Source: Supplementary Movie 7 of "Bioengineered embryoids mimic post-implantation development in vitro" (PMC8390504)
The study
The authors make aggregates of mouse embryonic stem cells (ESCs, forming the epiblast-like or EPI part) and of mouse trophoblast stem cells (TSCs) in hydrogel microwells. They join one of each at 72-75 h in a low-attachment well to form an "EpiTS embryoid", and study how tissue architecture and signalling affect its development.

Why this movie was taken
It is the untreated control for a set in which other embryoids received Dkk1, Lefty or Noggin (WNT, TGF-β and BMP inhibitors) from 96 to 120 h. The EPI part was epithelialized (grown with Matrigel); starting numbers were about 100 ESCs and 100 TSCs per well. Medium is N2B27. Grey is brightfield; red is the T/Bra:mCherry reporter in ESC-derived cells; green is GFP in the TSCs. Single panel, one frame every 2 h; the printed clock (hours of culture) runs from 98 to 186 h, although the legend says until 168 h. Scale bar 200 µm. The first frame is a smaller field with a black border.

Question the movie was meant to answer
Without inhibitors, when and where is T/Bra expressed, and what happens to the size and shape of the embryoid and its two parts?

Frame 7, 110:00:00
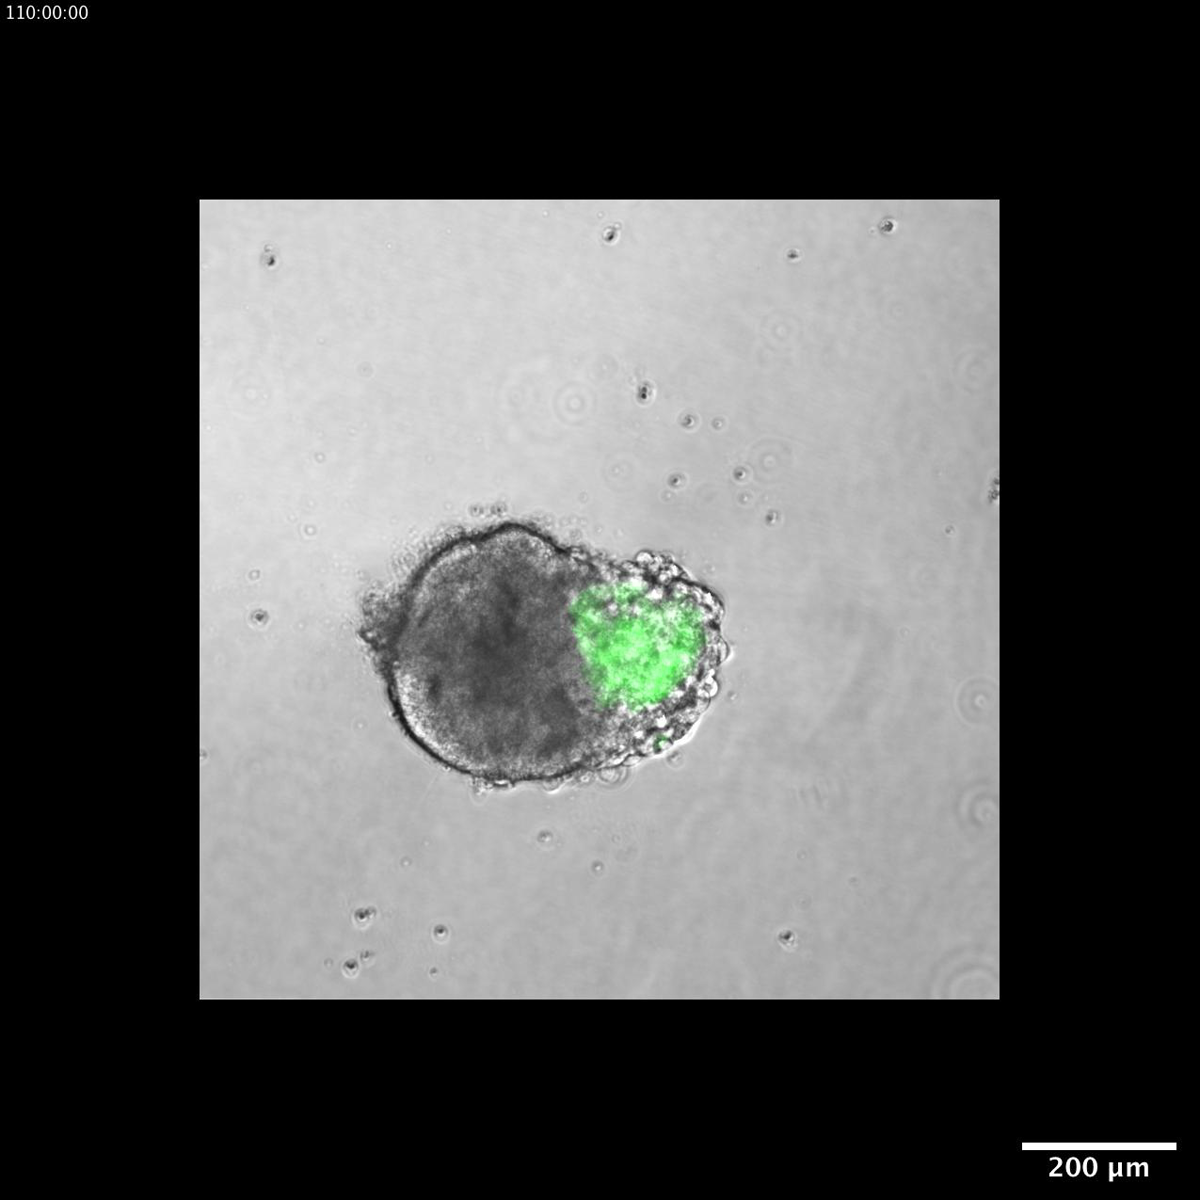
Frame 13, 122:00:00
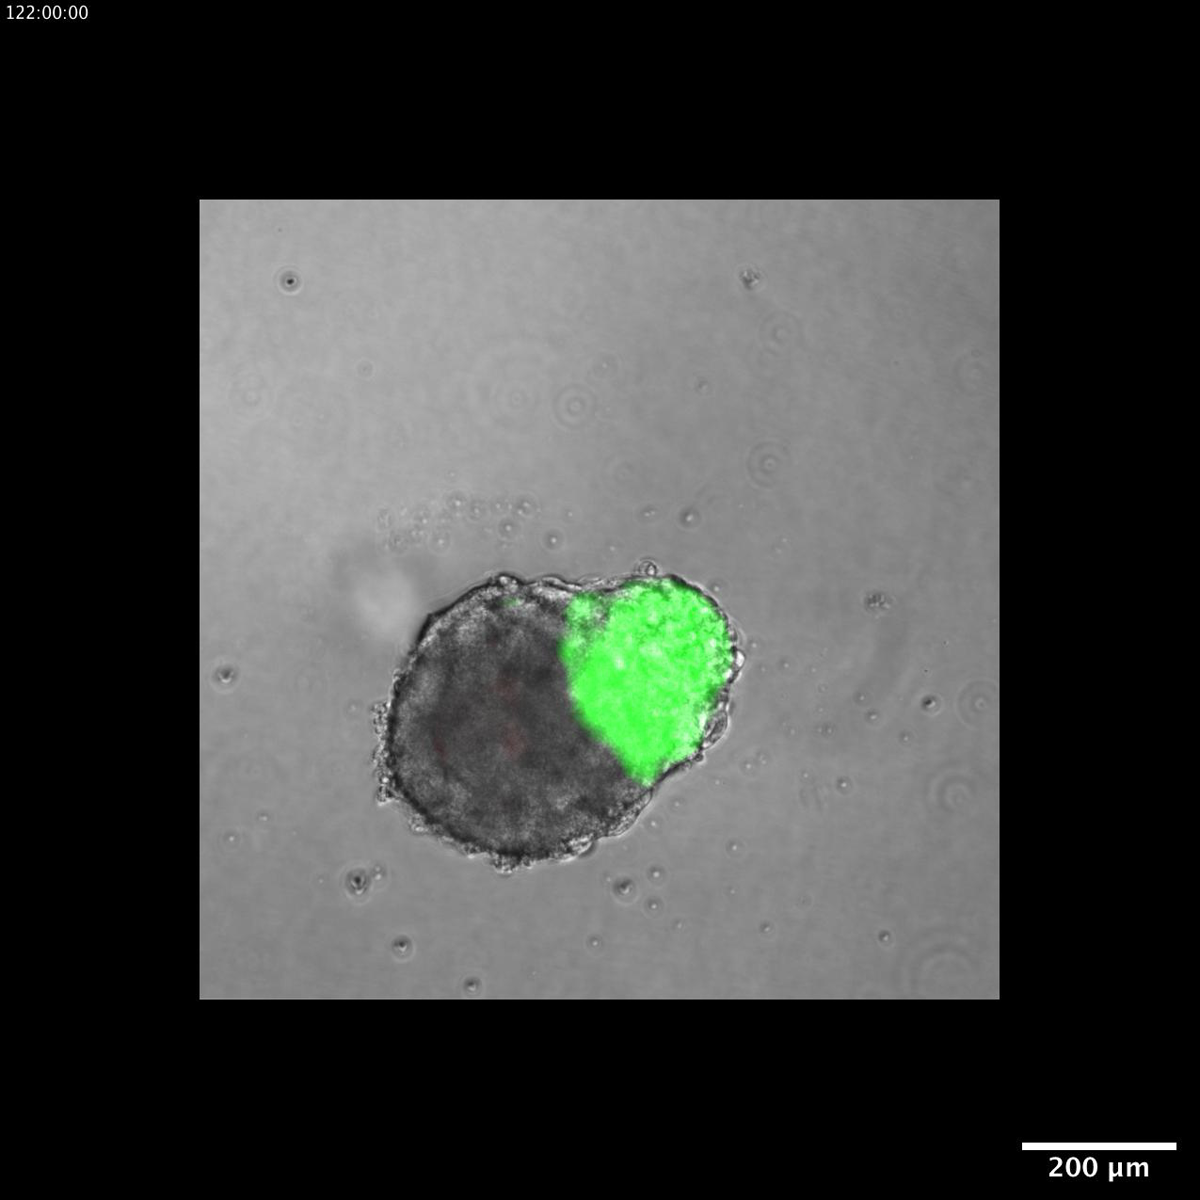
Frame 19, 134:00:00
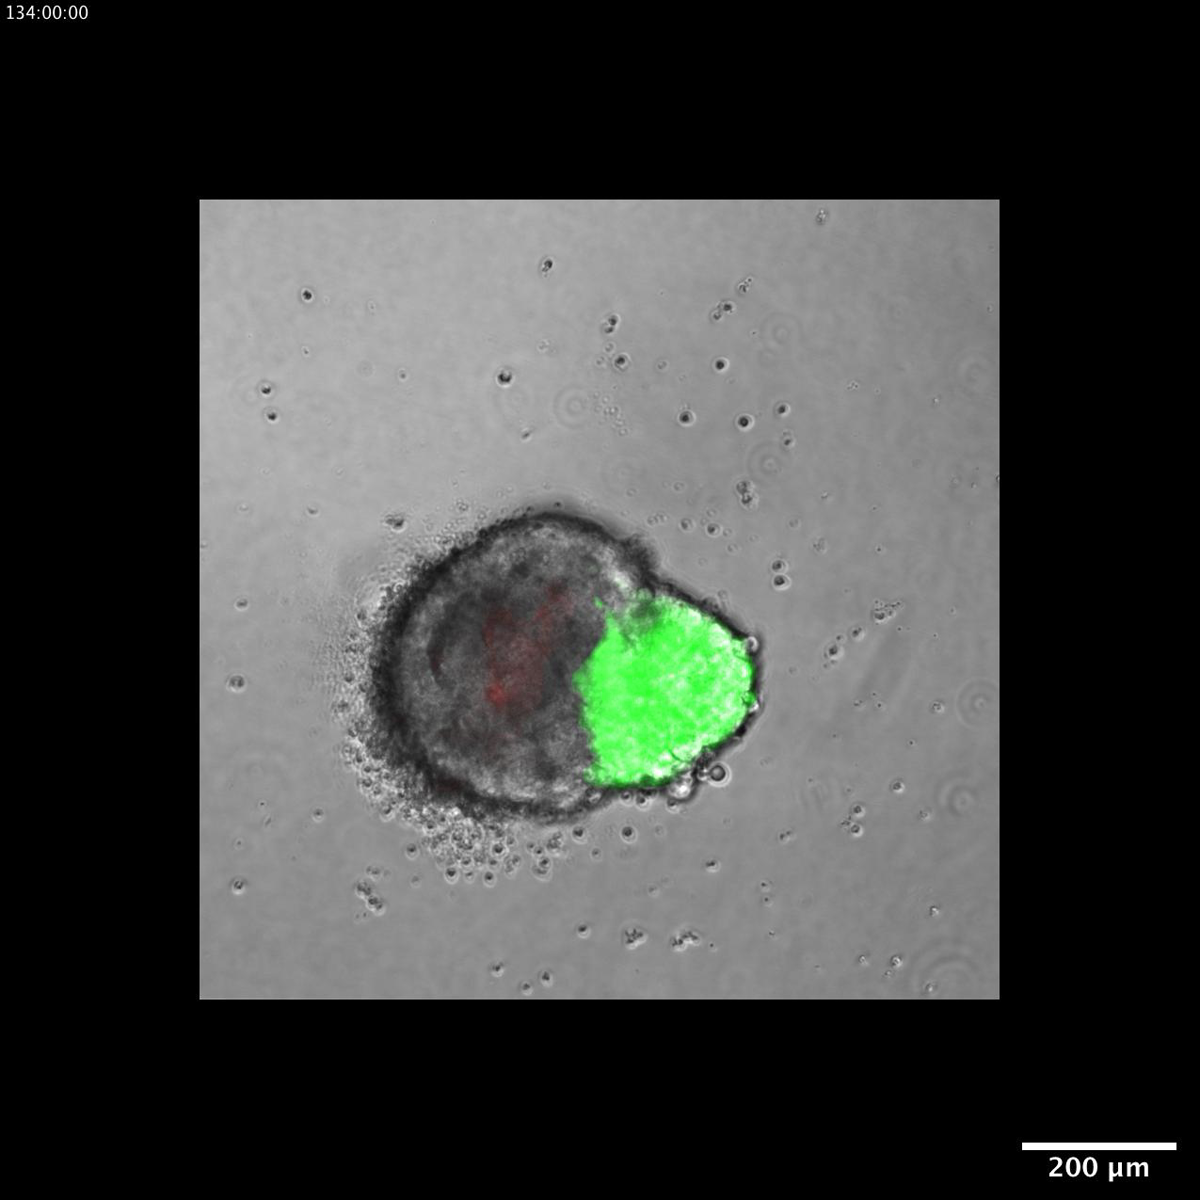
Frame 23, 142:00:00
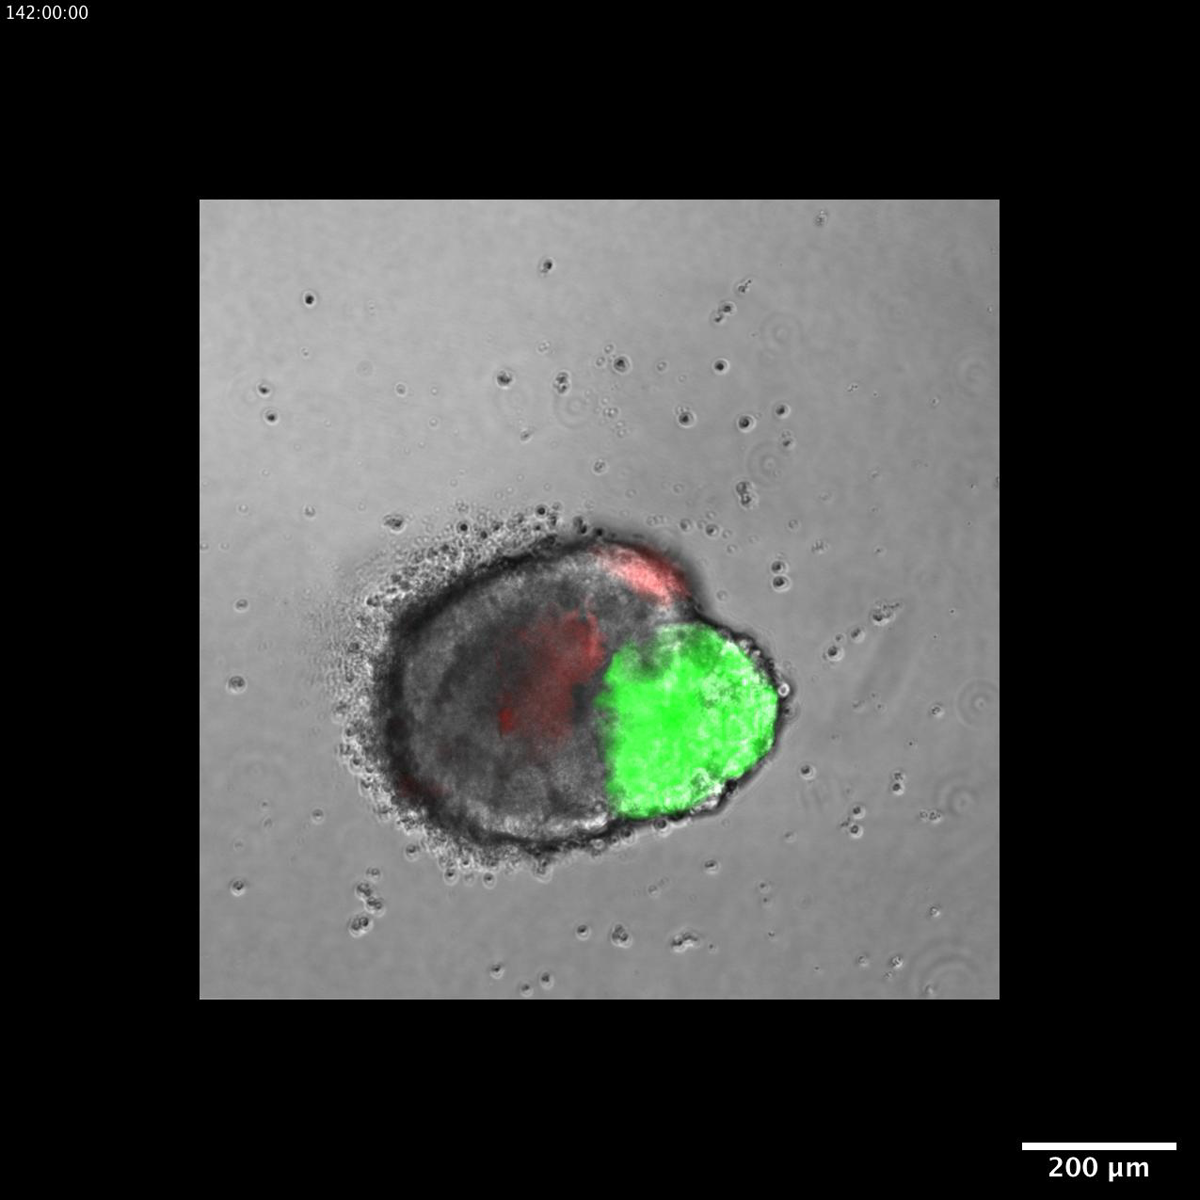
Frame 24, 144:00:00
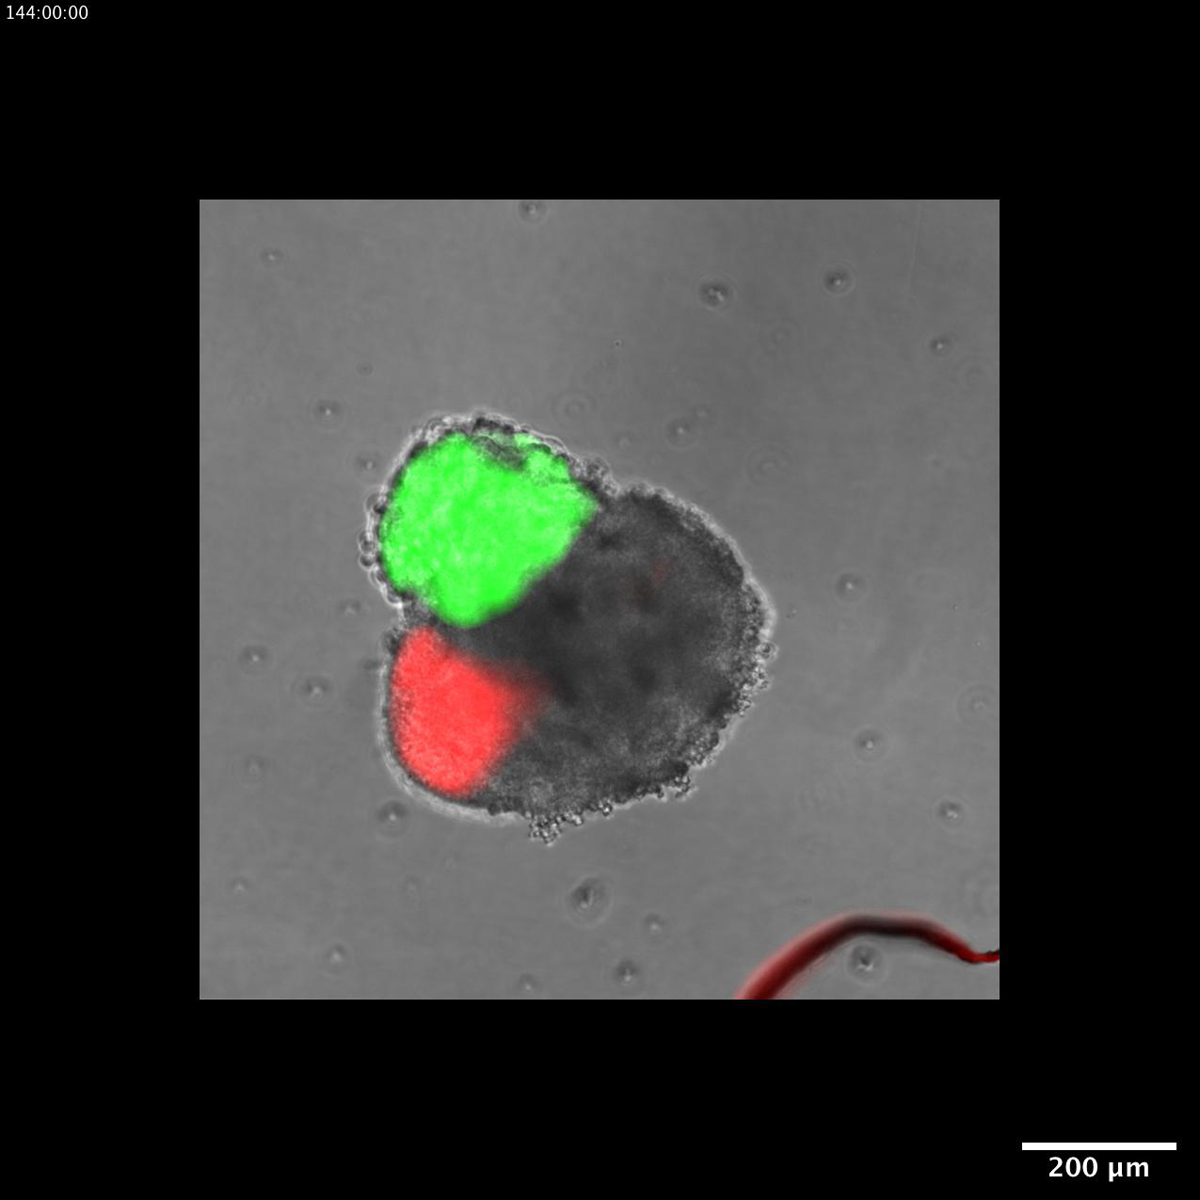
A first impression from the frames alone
The TSC border is locally different on the future T/Bra side about 18 h before T/Bra appears in the wall there. Seen: from 122-124 h the GFP-positive part has a GFP-poor corner on one side of the junction. By 130-142 h this is a distinct dim pocket beside the deepening notch. At 128-132 h thin GFP-positive strands also reach along the EPI surface on this side, and they are gone by about 138 h. The new T/Bra wall domain (140-142 h) and the shoulder (144 h) form on this same side. A weaker strand at the opposite junction at 128 h shows the difference is not absolute. Inference: local TSC spreading then retraction, TSC differentiation, or EPI cells intercalating could change BMP dose or contact and so bias which side becomes T/Bra-positive. The notes call the cause of one-sidedness unknown and do not mention this earlier asymmetry. It is one embryoid seen from one face.

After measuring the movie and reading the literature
Uneven trophoblast edge near later Brachyury side, unproven link
In one mouse embryo model the edge of the trophoblast clump was dimmer on the side where the gastrulation marker Brachyury later appeared in the outer wall, but this was clearly seen before Brachyury in only one of three embryo models and its cause was not tested.

First, what could not be shown. The claim needs blind scoring of many embryoids, 3D imaging and a one-sided change of trophoblast cells; none is possible from these files. The one test that could be run, looking for the pocket before T/Bra in other embryoids, gave 0 of 2.

The embryoid joins an epiblast-like ball to a GFP-marked trophoblast clump, and Brachyury (T/Bra) turns on beside the seam. Between 122 and 142 h, without a handling break, the trophoblast corner on the later wall-T/Bra side has 34-79% dim rim pixels against 12-24% on the other, in 11 of 11 frames. The patch keeps about half the displayed green. Green strands run onto the epiblast on the same side at 126-134 h, with a smaller one opposite. Wall T/Bra appears there at 140-142 h.

Several measurements cut against the reader's account. The same side is already dim at 102-120 h, so nothing begins at 122 h. At frame 14 the largest dim patch is at the opposite junction. The earliest faint central red, 126-134 h, lies more on the non-pocket side. At 144 h the embryoid was re-oriented, and then the T/Bra flank of the trophoblast is bright while the dim patch sits away from T/Bra. In Movie 4 repositioning changes the apparent side of T/Bra, so sides cannot be carried across such breaks.

The pocket is darker in brightfield in frames 15-23 and grows as the epiblast bulges beside it, which fits overlapping tissue late on. At frame 14 it is brighter, which does not. Overlap, mixing and GFP loss are not separable here.

Five opened files gave three more embryoids: those labelled Dkk1, Lefty and Noggin are identical in 36 of 36 frames, so they are not treatment comparisons. Movie 5 has the dim corner on the T/Bra side, but only after onset. Strands favour the T/Bra side in 2 of 3 embryoids seen beforehand (this one and Movie 8/9/10) and lie on both sides in Movie 4.

The paper reports one-sided T/Bra, need for contact and an unclear mechanism; I found no early edge asymmetry in its text or Figs 2-4. Supplementary Fig. 8 was unavailable. The nearest other model, iETX embryos, has boundary Brachyury and a different polarity cue.

Verdict: the unevenness is real in one embryoid; its link to the T/Bra side is untested and may be chance.

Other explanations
(1) TSC contact, spreading or retraction biases BMP dose and sets the T/Bra side: about 10%. For: strands favour the T/Bra side in 2 of 3 embryoids seen before wall T/Bra, and in Movie 8/9/10 GFP-positive patches flank the first T/Bra; the paper shows EPI-TSC contact is needed. Against: strands at both junctions in Movies 7 and 4; no full retraction in Movie 8/9/10; earliest central red in the main movie is on the other side; no functional test. (2) Early EPI change on the future posterior side deforms the TSC edge, or both share a cause: about 18%. For: notch and bulge grow with the pocket; the paper reports loss of epithelium in the T/Bra domain. Against: dimness from 102 h precedes visible bulging. (3) Local TSC differentiation or GFP loss: about 6%; no marker here; the frame 14 brightfield value fits it better than shading. (4) Display or optical artefact for the whole effect: about 4%; saturation hides contrast rather than making it, but the visible face clearly matters.

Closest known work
Nearest opened: PMC8390504 (source), one-sided T/Bra at the EPI-TSC interface and TSC bias of symmetry breaking; left as new is only an earlier left/right unevenness of the TSC edge in one embryoid. PMC7883308 (opened at passages): iETX embryos with Brachyury on one side of, or around, the ES/TS boundary, with shape change first on one side of that boundary and Cerl on the opposite side; has a VE layer, and no TS-edge or GFP asymmetry in the passages read. PMC8172561 (opened at passages): a BMP4-treated ESC aggregate fused to an untreated one organises the axis; shows a local source can instruct, not uneven TSC contact. Lead only, from PMC7883308's reference list, not opened: Richardson 2006, regionalised signalling in extraembryonic ectoderm and AVE position. PMC11485214: search result only.

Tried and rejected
Saturation as sole cause: rejected, dim side is seen in less saturated frames 3-12. GFP-free hole: rejected, GFP is intermediate. Pure shading throughout: not supported at frame 14. Carrying sides across handling steps: unsafe, since in Movie 4 T/Bra changes hand relative to the TSC-EPI axis between frames 22 and 23. In the main movie the wall T/Bra hand is the same at 142 and 144 h, but the pocket's is not. Counting Movies 8-10 as three replicates: rejected. Movie 5 scale bar read failed (19 px); its scale was estimated from the displayed bar. Strand areas in main frames 1-4 and Movie 8 frames 1-6, 13 and 24 include loose cells or green haze and were not relied on; Movie 8 frames 14-16 give the same side (about 2,074-3,056 vs 0-167 µm²).

